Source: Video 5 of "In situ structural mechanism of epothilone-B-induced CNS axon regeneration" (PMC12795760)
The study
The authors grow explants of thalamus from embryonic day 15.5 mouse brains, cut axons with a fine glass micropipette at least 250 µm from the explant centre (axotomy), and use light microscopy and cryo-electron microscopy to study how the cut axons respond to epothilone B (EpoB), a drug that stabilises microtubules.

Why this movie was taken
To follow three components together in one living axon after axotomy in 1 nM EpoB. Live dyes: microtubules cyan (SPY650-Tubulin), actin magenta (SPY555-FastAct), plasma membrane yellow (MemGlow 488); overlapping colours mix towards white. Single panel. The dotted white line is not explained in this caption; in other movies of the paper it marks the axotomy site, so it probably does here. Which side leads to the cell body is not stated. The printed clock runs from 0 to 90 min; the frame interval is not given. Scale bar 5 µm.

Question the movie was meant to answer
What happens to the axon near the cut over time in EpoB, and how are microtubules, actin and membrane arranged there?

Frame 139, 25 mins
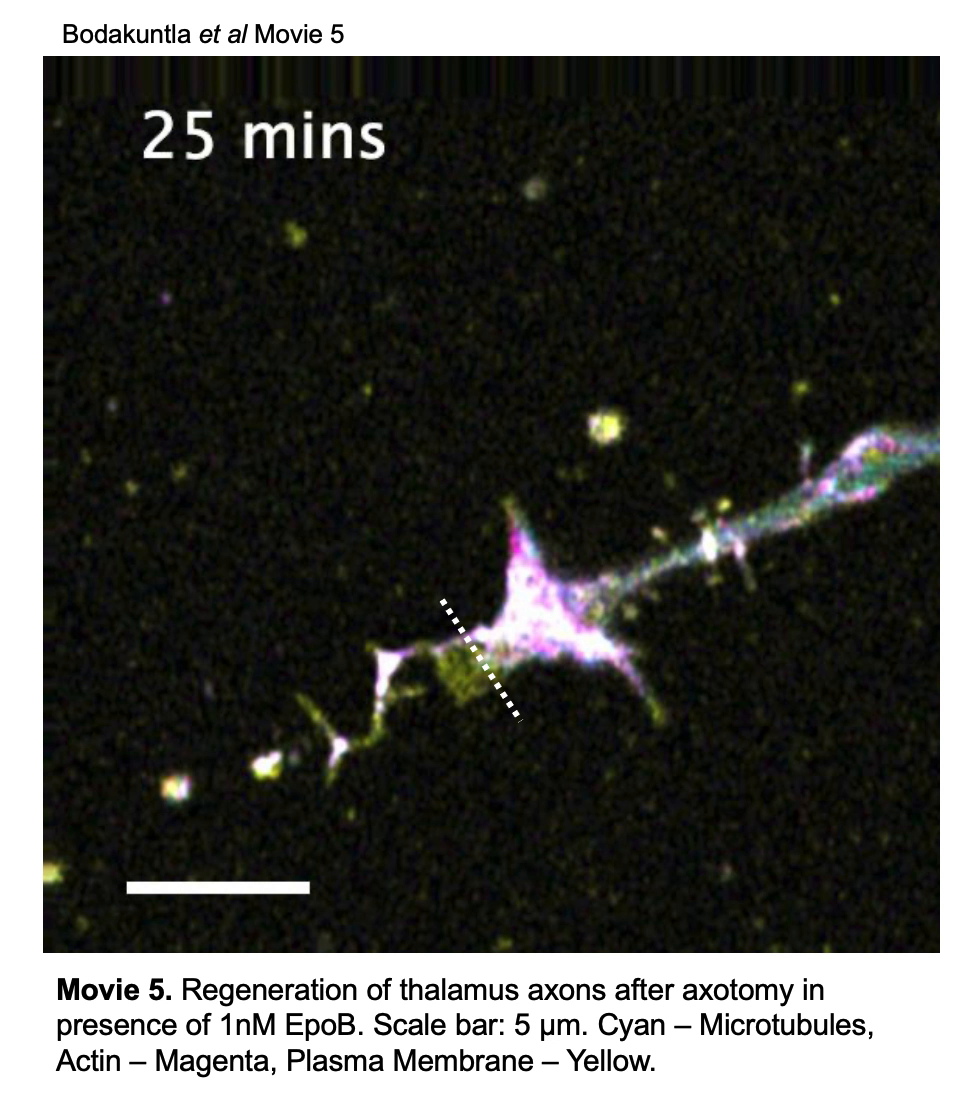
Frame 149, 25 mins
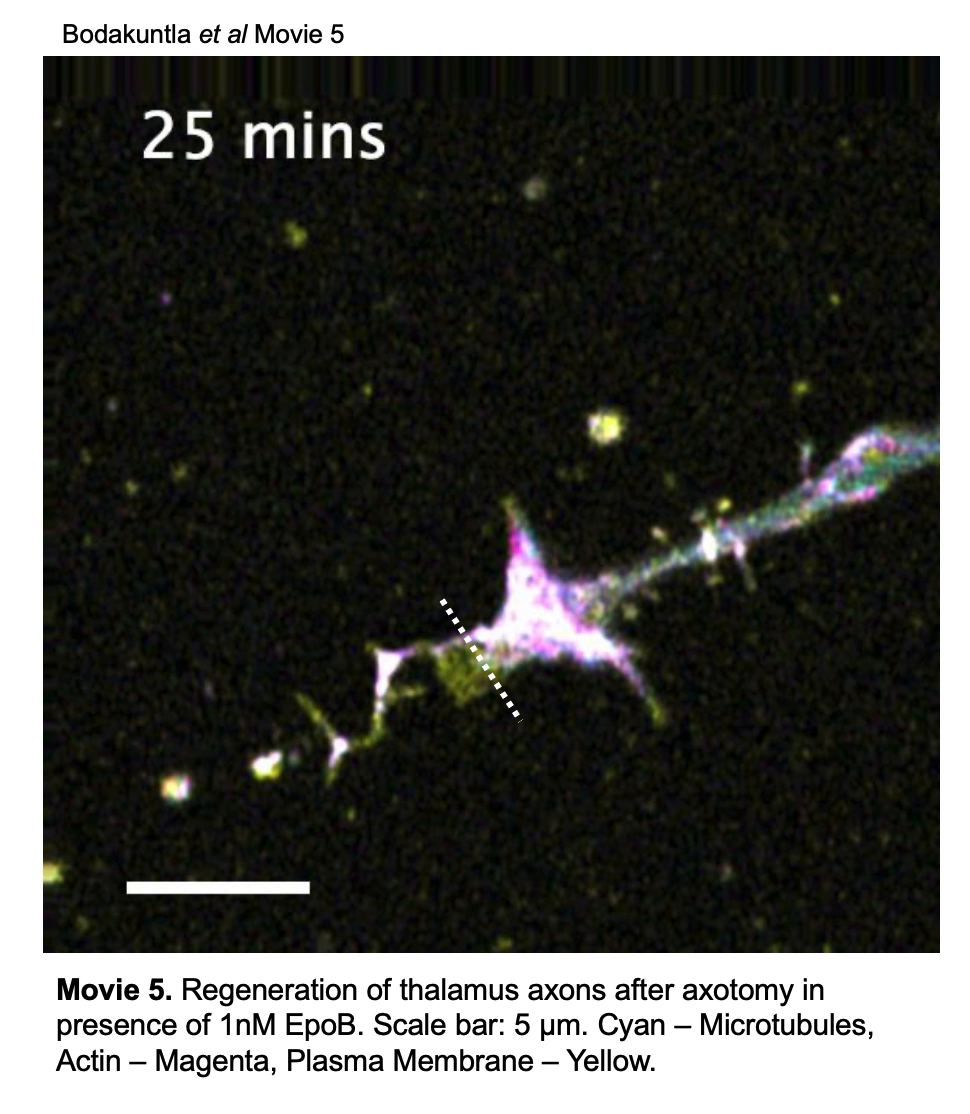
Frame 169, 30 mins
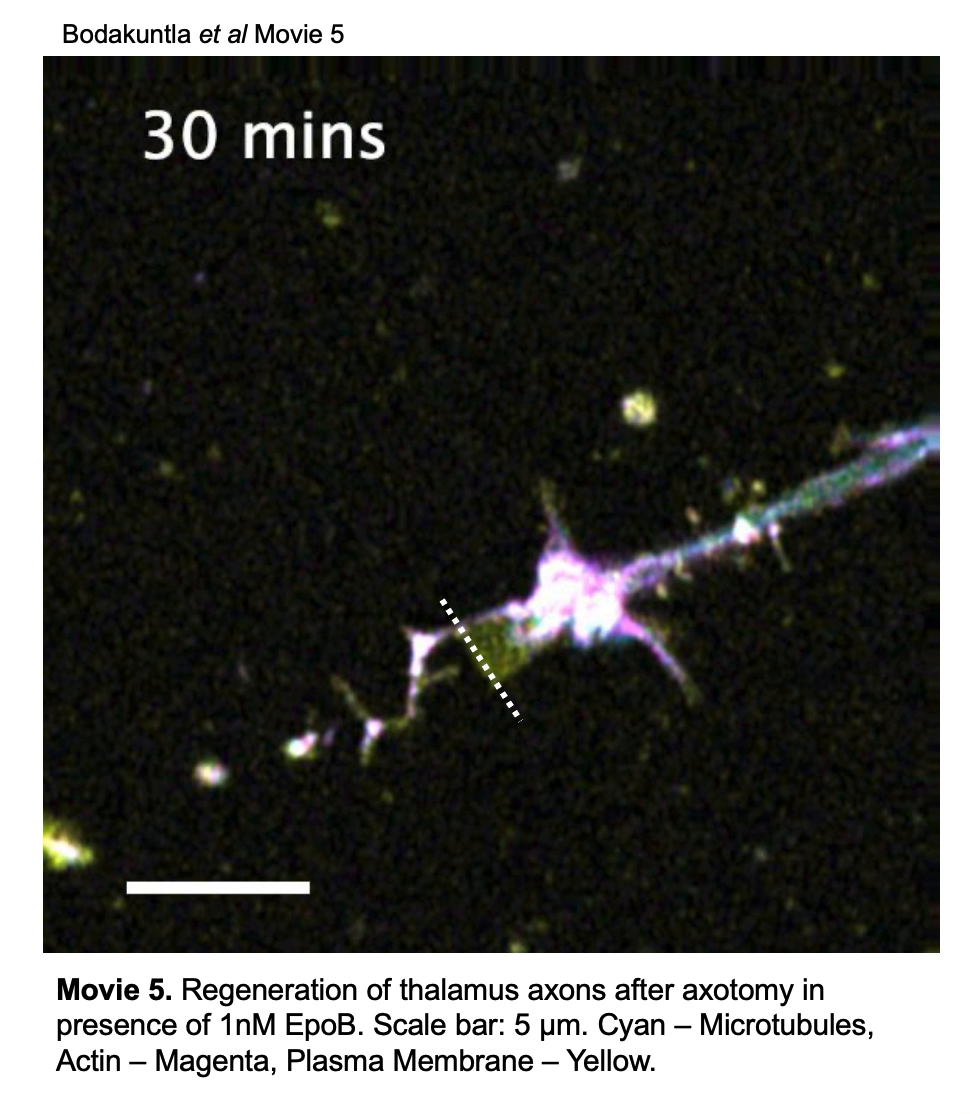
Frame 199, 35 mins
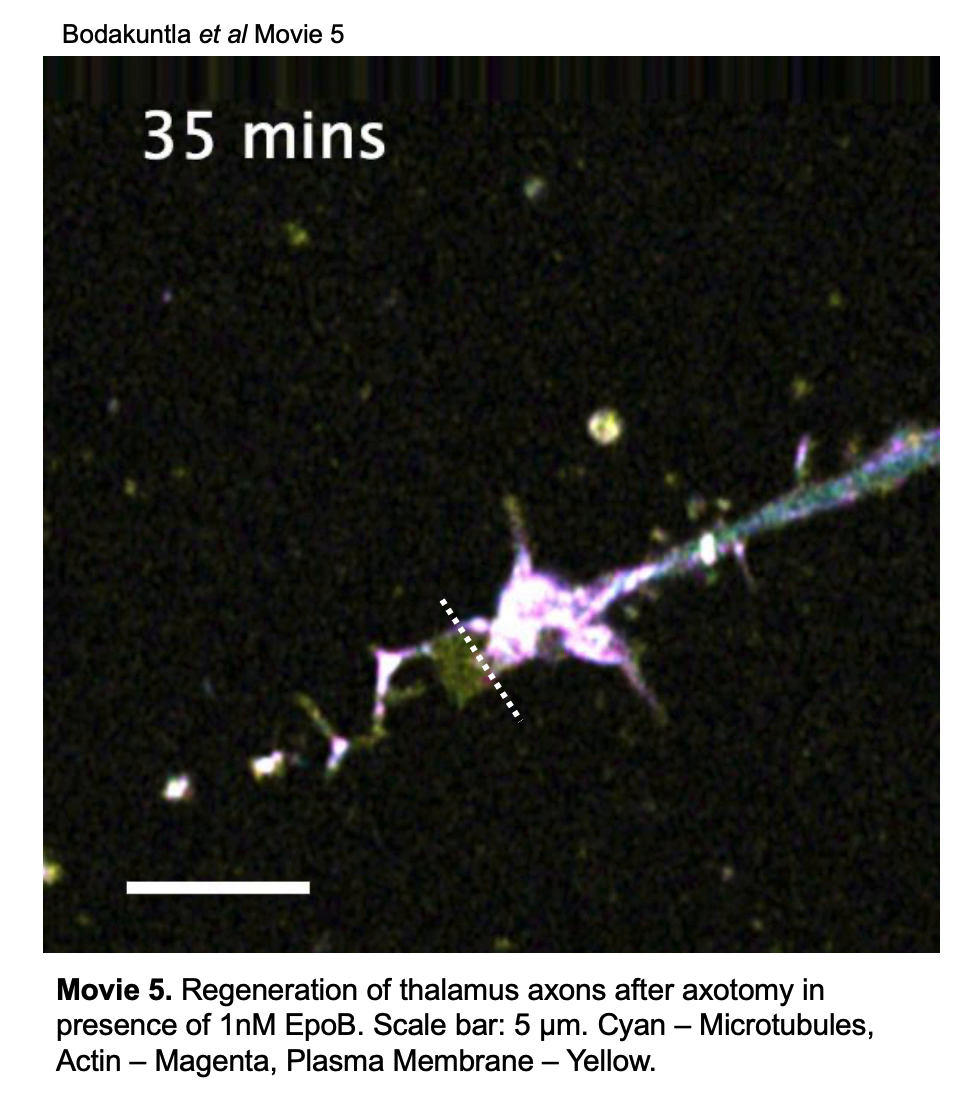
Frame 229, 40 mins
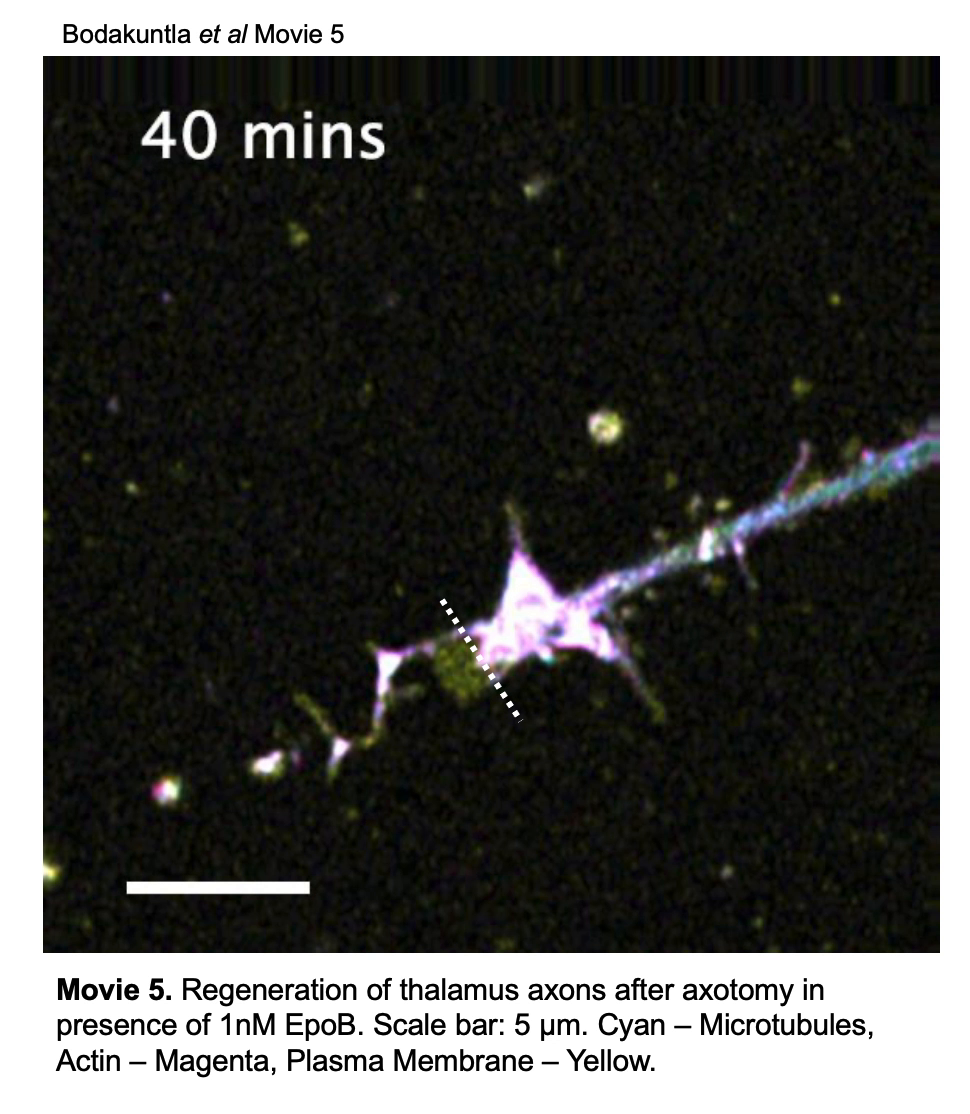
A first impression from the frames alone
Membrane-first, actin-later protrusions: thin membrane threads may be reused as tracks for new actin-filled processes. Seen: a faint membrane-labelled process is left where the shaft bulge shrinks (25 min) and an actin-rich process stands there at 35 min. The outer rear process is a faint thread at 65 min and is filled with actin and tubulin signal at 70 min. The front process is a fine, mainly membrane-labelled thread at 50 min and an actin-rich process from 75 min. The forward process grows along the old strand from 70 min. Known: retraction fibres and membrane tethers stay adherent and can guide re-spreading in other cells. Inference: this stump may regrow partly by refilling membrane threads left by earlier retraction, rather than only pushing out new membrane. The notes treat these events separately. Caveats: the front thread shortened and its base moved between 50 and 75 min, so it may not be the same structure, and a thin protrusion can look membrane-only because its actin is too sparse to detect.

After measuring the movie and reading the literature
Cut axon regrows from spikes already containing actin
In the one cut axon filmed, two of the long processes that grow after an hour start at thin spikes that already held actin, and a third crosses bare ground, so the idea that empty membrane threads form first and are later filled with actin was not shown at any of four sites.

The proposal was that a cut axon regrows partly by refilling empty membrane threads with actin. The decisive tests, cutting chosen threads, filming faster and comparing with no EpoB, cannot be run here, and no other opened movie has these labels. What can be tested is order, in one axon over 19 exposures. A lasting membrane-only thread that later filled was shown at 0 of 4 sites.

The shaft spike has actin when first seen alone at 25 min (24 SD). The outer rear spike sits almost still for an hour with actin at its base in 13 of 13 frames and at its tip in 10 of 13. The 65 min thread is already actin-dominated. The front spike has actin at base and tip in 13 of 13 frames. Its longer 50 min extension is truly membrane-dominated, but it is gone for the next four exposures, so the process at 75 min cannot be shown to refill it. The forward process leaves the zigzag strand and crosses bare gaps with actin rising from 5 to 32 SD while membrane dye stays at 0-3 SD. A process must have membrane, so the dye is a poor clock: it was loaded beforehand and the bead fades by about half. The twig it passes had weak actin in 5 of 5 earlier frames.

Several measurements favour the first reader. Spike tips are poor in actin relative to their bases (13 of 13 rear frames), membrane reaches slightly further than actin in 12 of 13, and the front and rear processes emerge where the old spikes stood. So a short membrane lead at a tip, or guidance by an old anchor, is not excluded. The patch at the cut shows that nearly actin-free membrane can be recognised (ratio 0-0.04 at 25-40 min).

The best reading is ordinary: after an hour, actin rises and two lateral processes lengthen from spikes that already contained it. Timing and position are seen; anchorage, guidance and any role of EpoB are untested.

The source prints this axon at 0, 50 and 95 min without discussing order. It reports no early actin-rich growth cone; the actin-rich processes from 65 min are worth noting beside that, in one axon. Regrowth along remnants and actin-filled retraction fibres are already described, as are respreading along such fibres and actin entering pulled membrane tubes. Interest is low.

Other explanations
1. Empty membrane threads refilled by actin (as proposed). FOR: front thread at 50 min; actin-poor tips; old and new positions agree at front and rear. AGAINST: front thread absent for four exposures before regrowth; actin already in the rear and front spikes, the shaft spike and, weakly, the twig; bare gaps crossed. About 10% for any site.

2. Dye and display effects produce the colour order: one membrane dye load that fades, a display change between 10 and 15 min (background about 11,12,12 to 16,16,12), channels apparently exposed in turn so moving processes split by colour. FOR: fading bead; actin and tubulin split at 80 min. AGAINST: cannot make actin rise to 40-60 SD. Contributor, about 70%; it overlaps with the best explanation.

3. Old spikes act as adhesive tracks or anchors whatever they contain. FOR: 2 of 2 lateral processes leave old spike sites. AGAINST: one axon, sites chosen afterwards, stump corners would protrude anyway, forward process leaves the strand. About 25%; untested.

4. Actin truly ahead of membrane. Implausible since a process is membrane-bound; weak labelling is simpler. About 3%.

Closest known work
Nearest: PMC3705140 (opened, passages; NG108-15 growth cone collapse) says neurites may re-grow along neurite remnants (retraction fibres) and describes retraction fibres as actin-filled membrane tubes held by the substrate. Same: reuse of remnants, actin already inside. Differs: cell line, no axotomy, no EpoB. Left as new: only this single EpoB-treated cut axon seen with three labels.

PMC7614879 (opened, passages): daughter cells respread along retraction fibres; same logic, other cells.

PMC13578904 (opened, passages): actin invades membrane tubes pulled from axons; a true membrane-first case, but artificial.

PMC12795760 (source, opened).

Other hits seen only as abstracts.

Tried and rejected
The first registration script failed and one noise box included the caption; both redone (16 replaced by 13, 20, 21). The 30 min exposure is shifted by about (18, 34) px and was realigned on the bead. Clipping: 7-28% of process pixels have one channel at maximum, none have all three, so bright ratios are approximate. Rotating the forward path is inconclusive: its own direction is not the best (0.81 at a neighbouring angle, most 0.1-0.5) but is among the highest because it points along the debris. Membrane tip tracing fails in moving processes, so the gaps of 3-6.6 µm at 75-90 min are upper bounds. My earlier wording that the twig carried little actin before 70 min was too strong: weak actin was there in 5 of 5 frames, although the window for the twig was wider than for its background test and lies near a bright node. Tubulin in the spikes follows actin and could be bleed-through; not tested.

